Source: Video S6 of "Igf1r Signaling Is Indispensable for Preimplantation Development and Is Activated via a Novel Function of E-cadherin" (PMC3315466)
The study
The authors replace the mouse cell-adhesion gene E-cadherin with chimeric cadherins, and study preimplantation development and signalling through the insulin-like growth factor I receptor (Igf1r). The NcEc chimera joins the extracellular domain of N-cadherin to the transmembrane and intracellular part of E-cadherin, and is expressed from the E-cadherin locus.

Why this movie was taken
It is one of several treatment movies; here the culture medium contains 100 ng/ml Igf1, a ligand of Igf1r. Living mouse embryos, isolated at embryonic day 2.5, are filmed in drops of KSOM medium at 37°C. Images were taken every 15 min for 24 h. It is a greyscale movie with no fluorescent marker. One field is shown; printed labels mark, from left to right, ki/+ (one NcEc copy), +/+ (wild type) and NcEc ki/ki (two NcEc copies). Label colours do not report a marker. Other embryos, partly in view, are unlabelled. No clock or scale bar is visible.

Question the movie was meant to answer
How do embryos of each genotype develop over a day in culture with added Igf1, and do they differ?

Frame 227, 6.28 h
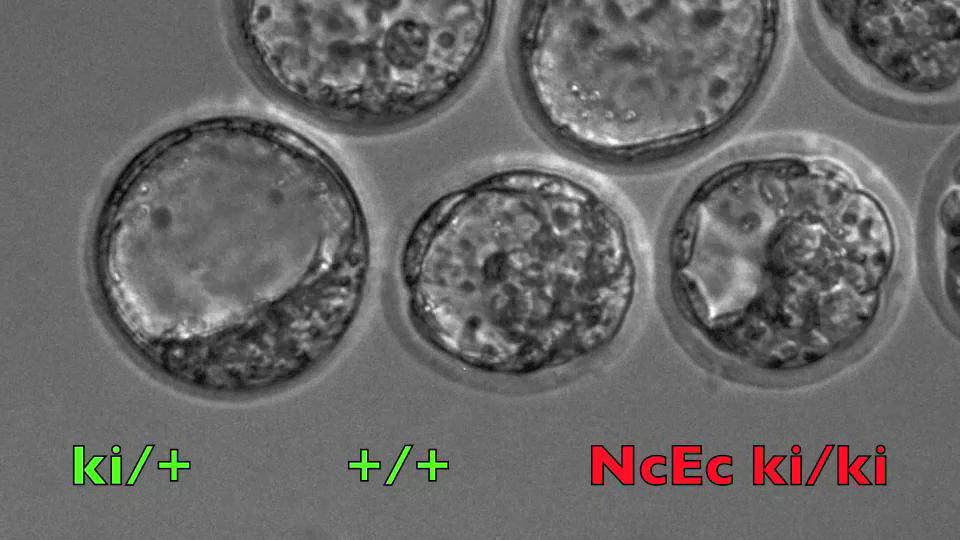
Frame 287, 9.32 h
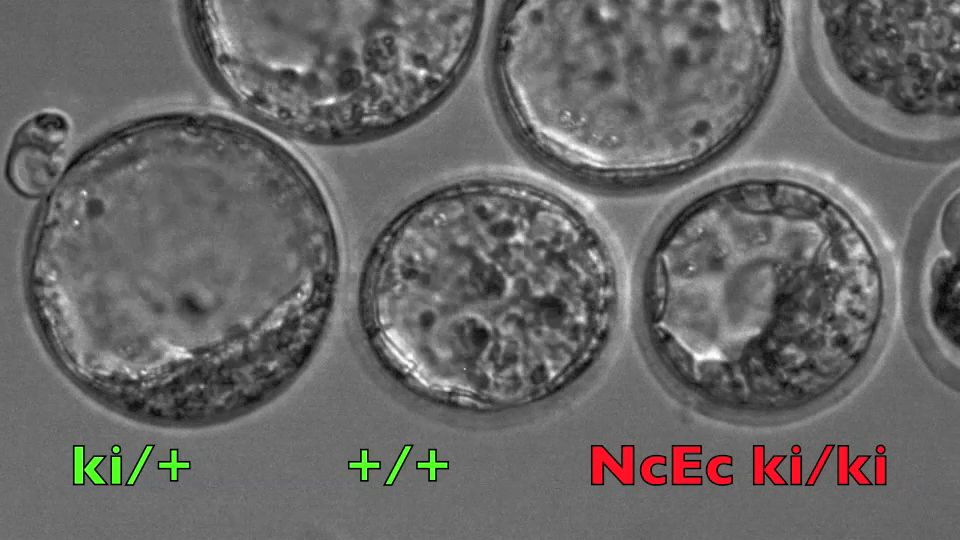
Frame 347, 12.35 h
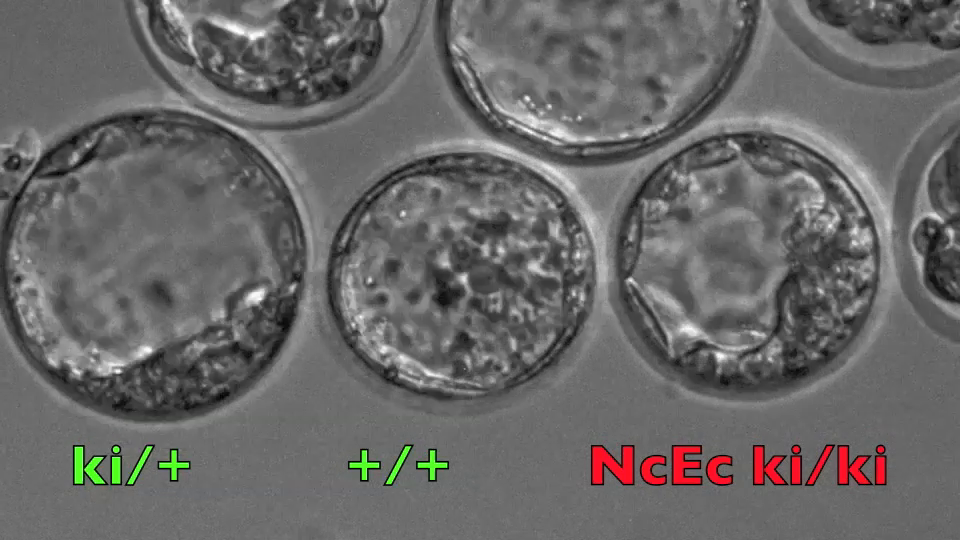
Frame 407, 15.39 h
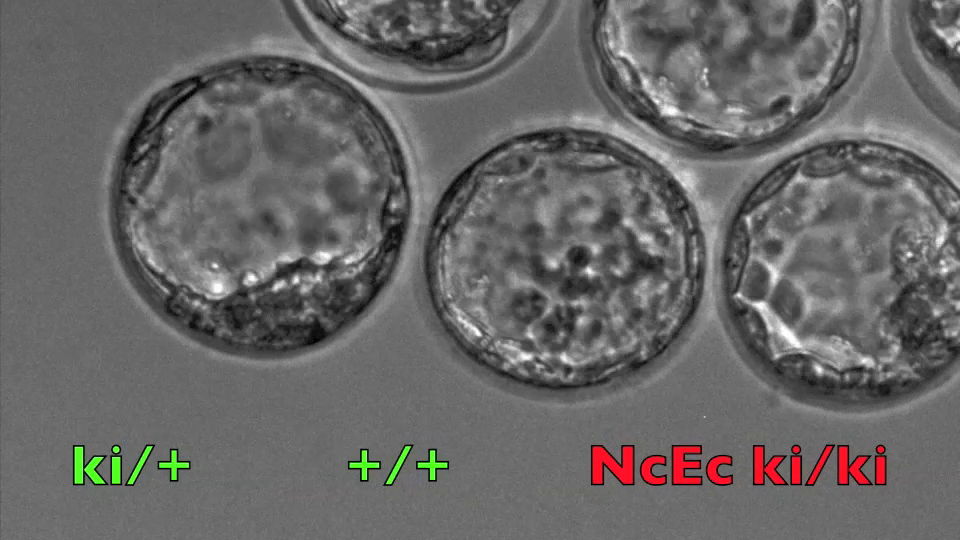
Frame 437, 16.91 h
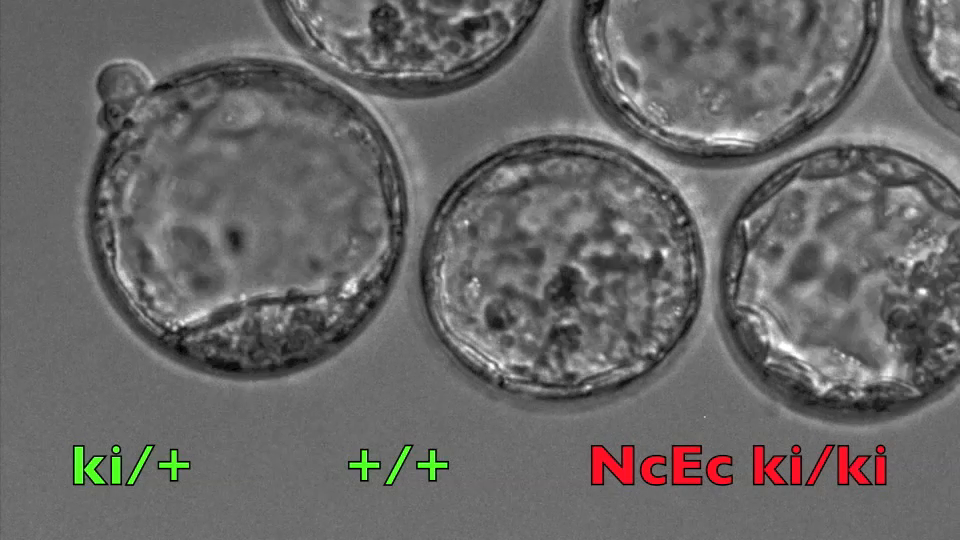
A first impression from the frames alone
Fluid-loss events may be clustered in time across neighbouring embryos. Seen in frames and notes: several step losses fall close together in different embryos. The wild type and ki/+ both shrink near 4.25 h, ki/+ and the wild type at 10.58 and 10.84 h, an unlabelled blastocyst and ki/ki at about 12.3 and 13.0 h, ki/ki then ki/+ and an unlabelled blastocyst at 17.0-17.5 h, the wild type and ki/+ in the same interval at 21.3 h, and ki/+ with an unlabelled neighbour at 22.1 h. Blastocysts are known to collapse spontaneously and individually. Inference: a shared trigger (temperature, osmolarity, stage or focus movement, contact or a diffusible signal) could make some of them coincide. The field jumps sideways between 12.35 and 13.01 h and focus changes near 21.92 h, so disturbance is plausible. With this many events, chance overlap is also possible. If the trigger is shared, collapse is a poor readout of genotype.

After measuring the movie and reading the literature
Neighbouring embryos do not detectably collapse together
Five early mouse embryos in this dish repeatedly lose fluid and shrink, but the times at which neighbours do so line up no more often than chance would give, and some apparent matches come from focus change, a jump of the field or hatching.

A mouse blastocyst fills with fluid, sometimes shrinks suddenly, and refills. The first reader saw several embryos in one drop doing this at nearly the same moments and asked whether something they share sets it off.

The test the reader proposed does not support that. I recovered 97 original images and outlined five embryos in each, two of them only partly visible. With artefact images removed, 22 losses made 8 pairs within one image, against 5.9 when each embryo's events are shifted in time (p=0.20). No pair fell in the same image, against 2.0 expected. Other thresholds and a local shuffle agree, and the step-by-step radius changes are uncorrelated (mean -0.002, p=0.50). The same test would almost always find two triggers reaching all five embryos, but would usually miss triggers reaching only two. None of five other movies shows a significant excess: 4 pairs against 3.2, p=0.40, with few events in four of them.

The losses themselves are plain. The wild type falls from 111 to 95 px at about 4 h and from 149 to 124 px near 19.4 h. The ki/ki embryo collapses at about 13, 17.25 and 18.4 h. The ki/+ embryo loses 5-6% at 2, 4.25 and 10.5 h and about 12% near 14.4 h. The near-matches at 4.25 and 10.6 h are in the pixels, one image apart.

Other listed matches are weaker. Around 12.35 h the field jumps 240 px, and the upper neighbour had collapsed before that. Around 21.3-22.1 h focus and field change together. At 17.4 h ki/+ is starting to hatch.

Some measurements go the other way. Losses in this movie fall on images where the field moved (41% of 27 against 21%, p=0.01), also one image later. Just after the field jumps, all three labelled embryos shrink 2-3% together at image 54, and two do so at image 75; refocusing could do this. The link weakens for large losses, was one of several uncorrected tests, and is at best marginal in the other movies. In one of them losses come before movement, as if a collapsing embryo moved its neighbours. The direction is unknown.

The paper reports pulsing in EcNc ki/ki embryos and calls the rescued NcEc trophectoderm stable; I found nothing on timing between neighbours in its text, Fig 5 or Fig S4. Individually cultured embryos also collapse. I conclude that these are ordinary independent collapses (about 80%), with artefacts adding apparent matches. What makes each embryo collapse is untested, and weak or pairwise triggering cannot be excluded.

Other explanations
1. Optical and tracking causes for part of the list (field jump, focus, hatching). Seen for three listed items; does not explain clear collapses. Contributes with about 90% probability.

2. Disturbance of the dish or raft triggering some losses. For: in S6, 41% of 27 events fall on images with field movement over 8 px against 21% expected (p=0.01); local movement rank 0.59 vs 0.46 at lag 0 (p=0.01) and also raised one image after movement (0.57, p=0.02 at 2%; 0.60, p=0.01 at 3%); non-collapsing embryos moved with the collapsing one; shared small shrinkages at images 54 and 75. Elsewhere: S1 lag 0 p=0.048 at 3% (6 events), S8 lag 1 p=0.04 at 2% (4 events). Against: S6 large losses (5%) give p=0.20; at 2% lag 0, S3 p=0.45, S4 0.18, S7 0.68, S8 0.30, S1 0.10; in S3 losses precede movement instead (lag -1, p=0.03), the order expected if collapse moves neighbours; many lags and thresholds, no correction. About 13%.

3. Diffusible or contact signal. For: some pairs are one image apart. Against: no significant excess within 1 image. About 3%.

4. Common temperature or osmolarity pulse hitting all embryos. No image shows collapse in all five, and the test had near-full power for this. About 2%.

5. Rise in collapse rate with stage. Local-jitter nulls keep slow rate changes and give the same answer. The rate itself was not tested.

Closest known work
Nearest opened: PMC6993169, human embryos cultured individually that still collapse spontaneously; it also summarises Niimura 2003 on weak and strong contractions in mouse blastocysts and 1929 rabbit films of repeated contraction and re-expansion. Same: spontaneous repeated collapse. Differs: no coincidence test between neighbours in the passages read.

PMC3315466 (source, opened): same movies; collapse pulsing by genotype, not timing between neighbours.

PMC12043133 (opened): mouse blastocyst cross-section and trophectoderm sodium over time, with a sodium rise just before collapse in one embryo; no synchrony test in the passages read.

PMC5383253 (opened): mouse embryos monitored individually in KSOM, collapse during hatching.

PMC11247853, PMC10546075 (openings only): collapse as a human embryo marker.

Left as new: only a negative coincidence test in five embryos. Searches on synchronous or disturbance-linked collapse returned no such report, but covered only titles and abstracts of open papers.

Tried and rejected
A texture mask merged touching embryos and was dropped. Images around the field jump were first sampled as duplicates and corrected to frames 347, 348 and 351. The first run on the other movies returned nothing and was repeated one or two at a time. Unreliable late tracking in S4 and S7 was cut, and the poorly tracked lower-left embryo of S4 left out. S8 gave only 54 images, S3 144 and S4 130, so their time per image may differ from 15 min. Right-edge embryos in S6 are too cropped to trace. U1 is the least reliable trace. The detector placed some U1 events from noisy outlines (images 7, 54, 62). Event calling was automatic, genotype unused, but I chose the thresholds. The movement link was kept only as a weak lead.

